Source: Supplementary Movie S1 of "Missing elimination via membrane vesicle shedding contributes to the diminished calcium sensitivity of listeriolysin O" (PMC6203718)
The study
The authors expose primary mixed glial cultures (astrocytes and microglia) from newborn C57BL/6 mice to pneumolysin (from Streptococcus pneumoniae) or listeriolysin O (from Listeria monocytogenes), at equal hemolytic strength and at different extracellular calcium levels, and compare cell permeabilization, membrane behaviour and the toxin held in membranes.

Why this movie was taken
It is the pneumolysin condition with normal calcium, 2 HU/ml toxin in 2 mM calcium, used as the reference for the other conditions. Membranes are stained with CellMask Deep Red (white on black here); the toxin itself is not labelled. Live laser scanning confocal imaging, 63x oil objective, shown as a single-panel z-plane reconstruction, a side view through the culture. 20 frames. The matching figure shows 0 and 5 min after toxin; the frame interval, the exact moment of toxin addition and the scale of this file are not stated.

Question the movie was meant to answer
Do the stained membranes change during exposure to pneumolysin in normal calcium, and if so how, when and where?

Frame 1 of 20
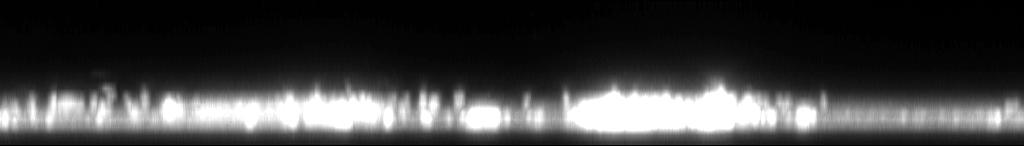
The glia lie as a low, attached sheet, with nearly all CellMask-stained membrane held close to the substrate and the medium above almost empty. Side-on, a thick mound, probably the body of one cell or several crowded together, gives way to a thin layer that is likely spread astrocyte lamella. Short peaks along the upper surface could be ruffles, processes or small vesicles that predate the toxin. The stain does not distinguish astrocytes from microglia, and saturation and axial blur hide individual membranes and exaggerate height.

Normally the plasma membrane keeps calcium about ten-thousand-fold lower inside than outside. Pneumolysin is known to bind membrane cholesterol, assemble into rings of some 30 to 50 subunits and insert a pore roughly 25 nm wide. With 2 mM calcium outside, such pores would let calcium rush in. In other cells this influx triggers repair: annexins and ESCRT-III gather at the damage, and pore-bearing membrane is shed as vesicles or blebs, or is internalised. The experiment asks whether glial membrane responds in this way.

I see no clear shedding or tall blebs yet, so this serves as the baseline, although toxin may already be present, since its addition time is not given.

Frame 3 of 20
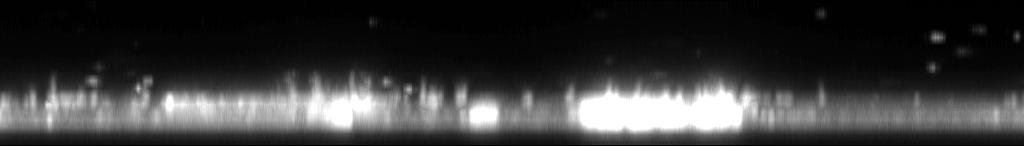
The glia have probably begun releasing membrane into the medium. Small CellMask-stained particles, almost absent at baseline, now hover just above the sheet, and a scattered group floats well clear of the thin lamella. Only a few faint ones preceded them, so most appear within a single frame step. This fits the shedding of pore-bearing membrane as vesicles, which in other cells follows calcium influx through such pores. However, I see no particle pinch off, and the high group has no visible source below it, so those particles may have drifted in or been stirred up by toxin addition.

The attached membrane also dims: the thin lamella has lost about a quarter of its stain in two steps. The clumps on the outer side of the thick body fade nearly to lamella level, while one between the two bright bodies still stands out and the thick body stays saturated, which could hide loss there. Bleaching or dye loss could contribute, and the few particles are unlikely to account for it all.

Meanwhile some surface projections grow: several stand taller and sharper than at baseline, and one lengthens into a thin spike, although the membrane beneath them is fading. They may be actin-based protrusions, or membrane tubes like those described at pneumolysin-damaged sites in other cells (PMC9074694). The sheet stays attached with no large blebs.

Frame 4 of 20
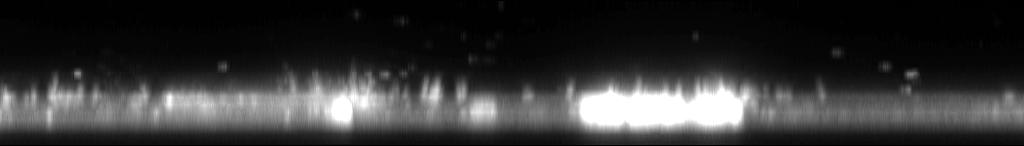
The glia keep losing stained membrane from the attached sheet, about a sixth of the lamella's signal in this step, while more particles appear in the medium. Several small CellMask-positive particles now float above the region between the two brightest cell bodies, where there was almost nothing a frame ago. This time stained peaks lie beneath them, so local shedding of damaged membrane is more plausible, although no particle is seen leaving a cell. The high group over the thin lamella is gone, and a few particles hang lower and nearer the thick body. They may be the same ones drifting, so free particles evidently do not stay near their source.

The surface projections now stand at their tallest, especially between the two bright bodies and around the smaller one. The whole sheet sits slightly higher in this frame, which exaggerates their height, but several were already lengthening before, so the upper membrane is probably being drawn out while the layer below loses stain.

The smaller bright body now stands out as a compact, rounded core because the membrane around it has dimmed. That could be a cell retracting or swelling, but a saturated patch also shrinks when overall signal falls. The clump between the two bright bodies now fades markedly as well. The thick body remains saturated and the sheet attached.

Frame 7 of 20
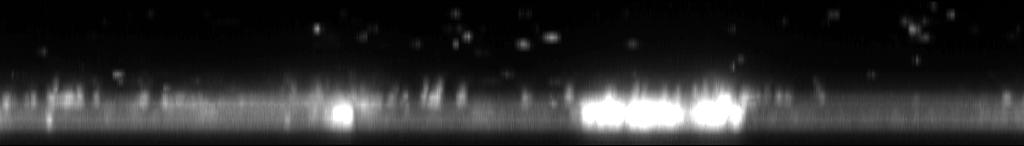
The glia lose a last large portion of stain at frame 5, and then the fast phase ends: the lamella drops by about a tenth in that step, leaving little more than half its starting signal, and changes by only a few percent over the next two. CellMask-positive particles become somewhat more numerous and reach higher into the medium, so their supply does not follow the dimming step for step. Shedding driven by calcium entering through pneumolysin pores could explain the particles, but early dye loss or bleaching may account for much of the dimming.

The fine peaks around the smaller bright body fade more than those elsewhere, over two to three frames. Part of the first drop comes as the sheet settles back from its slightly raised position. Particles hover above these peaks at frame 5, which suits local release, but I see none detach. Particles also change position every frame and float over bare lamella, so my frame 4 argument for a local source is weaker: they mix freely.

The faint body between the two bright ones fades almost to lamella level, and the thick body resolves into lobes with a dark gap. Its outer edges hold, so it probably was several crowded cells or lobes revealed as saturation eases. Many projections that lengthened earlier remain taller than at baseline, so loss is uneven. The sheet neither lifts off nor forms large blebs.

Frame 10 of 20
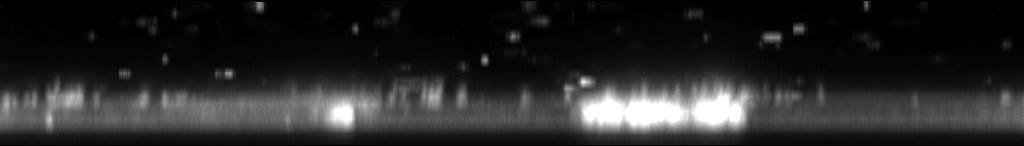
The glia now seem to be in a slower phase: the attached membrane loses about another tenth of its stain over three steps, while the medium stays populated with CellMask-positive particles reaching the top of the imaged volume. Their number dips at frame 9 and recovers at frame 10, so drift through the imaged slice, rather than release rate, probably sets the count. Continued shedding remains plausible, but particles released earlier could simply be circulating.

The best candidate for local release is the shoulder of the thick body. A faint particle sits there at frame 9, and by frame 10 a brighter one lies just above it while the neighbouring surface peak looks dimmer and broken up. However, other particles hung above that body a frame earlier, so one may have drifted down.

The thick body itself keeps easing out of saturation, and the gap between its lobes widens and a second begins to show, while its outer edges stay put. That is stain fading from crowded lobes rather than the body retracting. Most peaks persist and no large blebs form, so any membrane loss is in small pieces, without gross swelling or detachment.

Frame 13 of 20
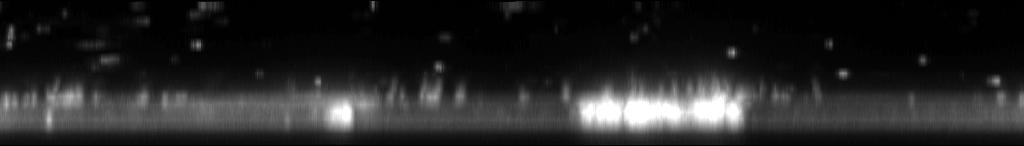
The glia have settled into slow decline rather than a true steady state: the lamella loses only about two percent of its stain per step and the thick body continues to ease out of saturation, while CellMask-positive particles keep moving through the medium above. Their number falls at frame 11 and rises again by frame 12, and almost none can be followed from one frame to the next, as expected for small, freely suspended membrane fragments carried by diffusion or flow.

The release I proposed at the shoulder of the thick body now looks doubtful: the bright particle is gone by frame 11, but the peak beneath it stands whole again and stays so, so the particle was probably passing. Likewise, one that rests on the far peak cluster at frame 12 leaves that cluster unchanged.

If shedding caused the early stain loss, it has probably slowed, through repair or because little readily shed membrane remains. The residual loss is gradual and seen in lamella and bodies alike, which bleaching or slow dye loss would also give. The persistent peaks and cell bodies argue against wholesale membrane breakdown, but cannot show whether pores are sealed.

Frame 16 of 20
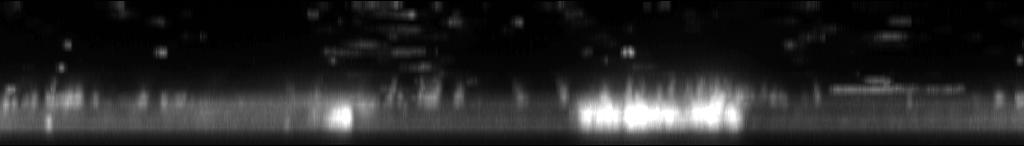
The attached glia dim only slightly further, while the stained material above them becomes more abundant and coarser. At frame 15 a cluster of larger, brighter CellMask-positive pieces hangs high above the smaller bright body, and it is gone by frame 16. The cell below loses no visible membrane, so these pieces probably came from elsewhere. They could be bigger fragments or clumped vesicles, which weakens my frame 10 idea that loss is only in small pieces.

By frame 16 several particles are drawn out into flat streaks, and a long one lies just above the thin lamella beyond the thick body. It appears in one step, with the lamella beneath unchanged, so it is more likely debris swept sideways during the scan than a membrane tube growing from a cell.

Flow through the medium would therefore supply much of this material. Continued shedding elsewhere remains plausible. The cells in view show no large bleb, retraction or detachment, but a few thin projections over the middle of the thick body stand out more clearly from frame 14, partly because the body beneath them is losing its glare.

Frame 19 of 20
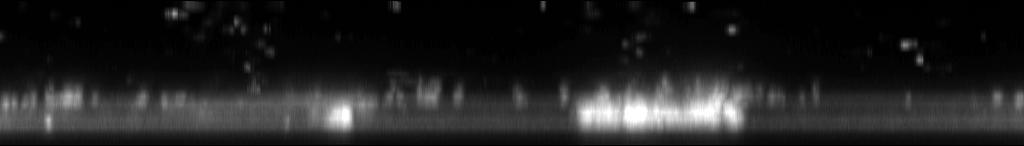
The attached glia keep their shape and place, but not their brightness: the lamella loses nearly a tenth of its CellMask signal over these three steps, and the thick body loses most of its remaining saturation and separates into uneven lobes. The outer edges do not move, so stain is fading from these cells without visible retraction.

Over the middle of the thick body a projection broadens into a small tuft between frames 17 and 19. It stays over the same spot, unlike passing particles, so it is probably attached membrane: a protrusion or a small bleb. It is the clearest late change at a cell surface, though no piece is seen leaving it.

The membrane particles above keep turning over. The long streak over the outer lamella vanishes in one step and leaves the lamella intact, which supports drifting debris. A bright, two-part fragment appears high beyond the thick body at frame 18 and is gone from there by frame 19, without a visible source. Fewer particles remain by then, but earlier dips recovered, so this need not mean shedding has stopped. One loose string reaches down to the lamella, yet nothing below it changes, so settling is as likely as release.

Loss of stain was fastest early, and the late part is slow and general, so bleaching or dye loss fits it as well as membrane loss. This stain cannot show whether pores were removed or whether the cells remain permeable.

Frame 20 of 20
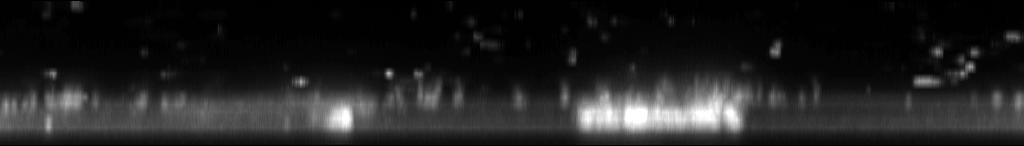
The glia end the movie in the same slow decline: cell bodies, lamella and surface peaks hold their place with only slight further dimming, and the tuft over the thick body is fainter, while suspended membrane is still replaced above them. A loose cluster of CellMask-positive pieces, one drawn into a flat streak, appears low over the outer lamella in a single step. A dark gap separates it from the lamella, whose small peaks stay intact, so it more likely drifted or settled there than budded off below. Other particles now sit just above peaks near the smaller bright body, which also lose nothing visible. Particles recover slightly in number, so the dip at frame 19 was not an end to the supply.

Overall, the lamella lost about three fifths of its stain, most of it by frame 5, while particles appeared from frame 3 and persisted. Shedding of pore-damaged membrane is the likeliest source of the particles, but none was seen detaching, and stirred or recirculating debris could contribute. The dimming itself is weaker evidence, because bleaching or dye loss could produce much of it. Calcium's role needs the other calcium conditions.

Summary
Glial cells normally keep calcium far lower inside than outside. Pneumolysin is known to bind membrane cholesterol and assemble pores; with calcium outside, the influx recruits annexins and ESCRT proteins and leads to release of toxin-bearing microvesicles in other cells (PMC9074694). Here the culture starts as an attached sheet with bright CellMask-stained bodies, thin lamella and almost empty medium (frame 1). The unsaturated lamella then loses about 44% of its stain by frame 5, and many clumps fade to lamella level. Over frames 1-4 several surface projections grow taller and sharper even as the membrane below dims; frames 4-5 exaggerate this because the sheet sits slightly higher. Stained particles appear above the sheet at frame 3, become more numerous and reach higher, and persist to the end. After frame 5 the lamella declines slowly, by 2-3% per frame, to about 38% of its start; it does not reach a true plateau. The thick body also keeps fading, with fixed outer edges, and carries a small tuft at frames 17-19. The cells show no large bleb, detachment or clear retraction. Early shedding followed by repair or exhaustion is my interpretation. The frame interval is not given, so timing is by frame only.

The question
Yes, the stained membranes change, but the movie answers only partly. The attached sheet loses signal fast between frames 1 and 5 and slowly afterwards, unevenly: clumps beside the cell bodies fade most, while the main bodies and many peaks persist. CellMask-positive particles appear above the cells at frames 3-4, populate the medium by frame 10 and remain through frame 20. Vesicle shedding during pneumolysin exposure fits the particles and the early growth of projections best. However, no particle is clearly seen detaching, particles drift between regions, and stirred debris could contribute. The dimming is poor evidence for shedding: in a companion movie of the study (S4) the image dims about as much with almost no particles above the cells, whereas in another (S2) it brightens. Without the exact toxin addition time, an untreated control or the conditions of those movies, neither toxin nor calcium can be assigned as the cause.

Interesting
First, two compact bodies stay brighter while neighbouring membrane fades. They could be microglia, crowded cells, or permeabilised cells whose internal membranes took up dye. Confidence is moderate that the difference is real, since saturation hides early loss, and low on its cause. Iba1 and GFAP staining plus propidium iodide entry would test this.

Second, fast loss of stain ends by frame 5 while particles persist. Shedding may have slowed, leaving vesicles to circulate, or cells outside the slice may still supply them. Confidence is moderate in the pattern, low in the mechanism. Gentle medium exchange mid-exposure would show whether new particles appear; a toxin-free movie would measure bleaching, and labelled toxin would show whether particles carry it.

Third, surface projections lengthen early, and a tuft forms late over the thick body. They may be actin-based protrusions or membrane tubes and blebs that precede release. Confidence is moderate that they change, because the same sites can be followed over frames, and low in what they are. Faster volumetric imaging with an annexin or actin reporter would separate these.

Fourth, suspended material is briefly coarser around frames 14-16, with bright pieces and streaks, and its mean size falls again afterwards. Vesicles may clump, or some cells may fragment. Confidence is low, because movement during scanning can stretch particles; electron microscopy of collected medium would help.

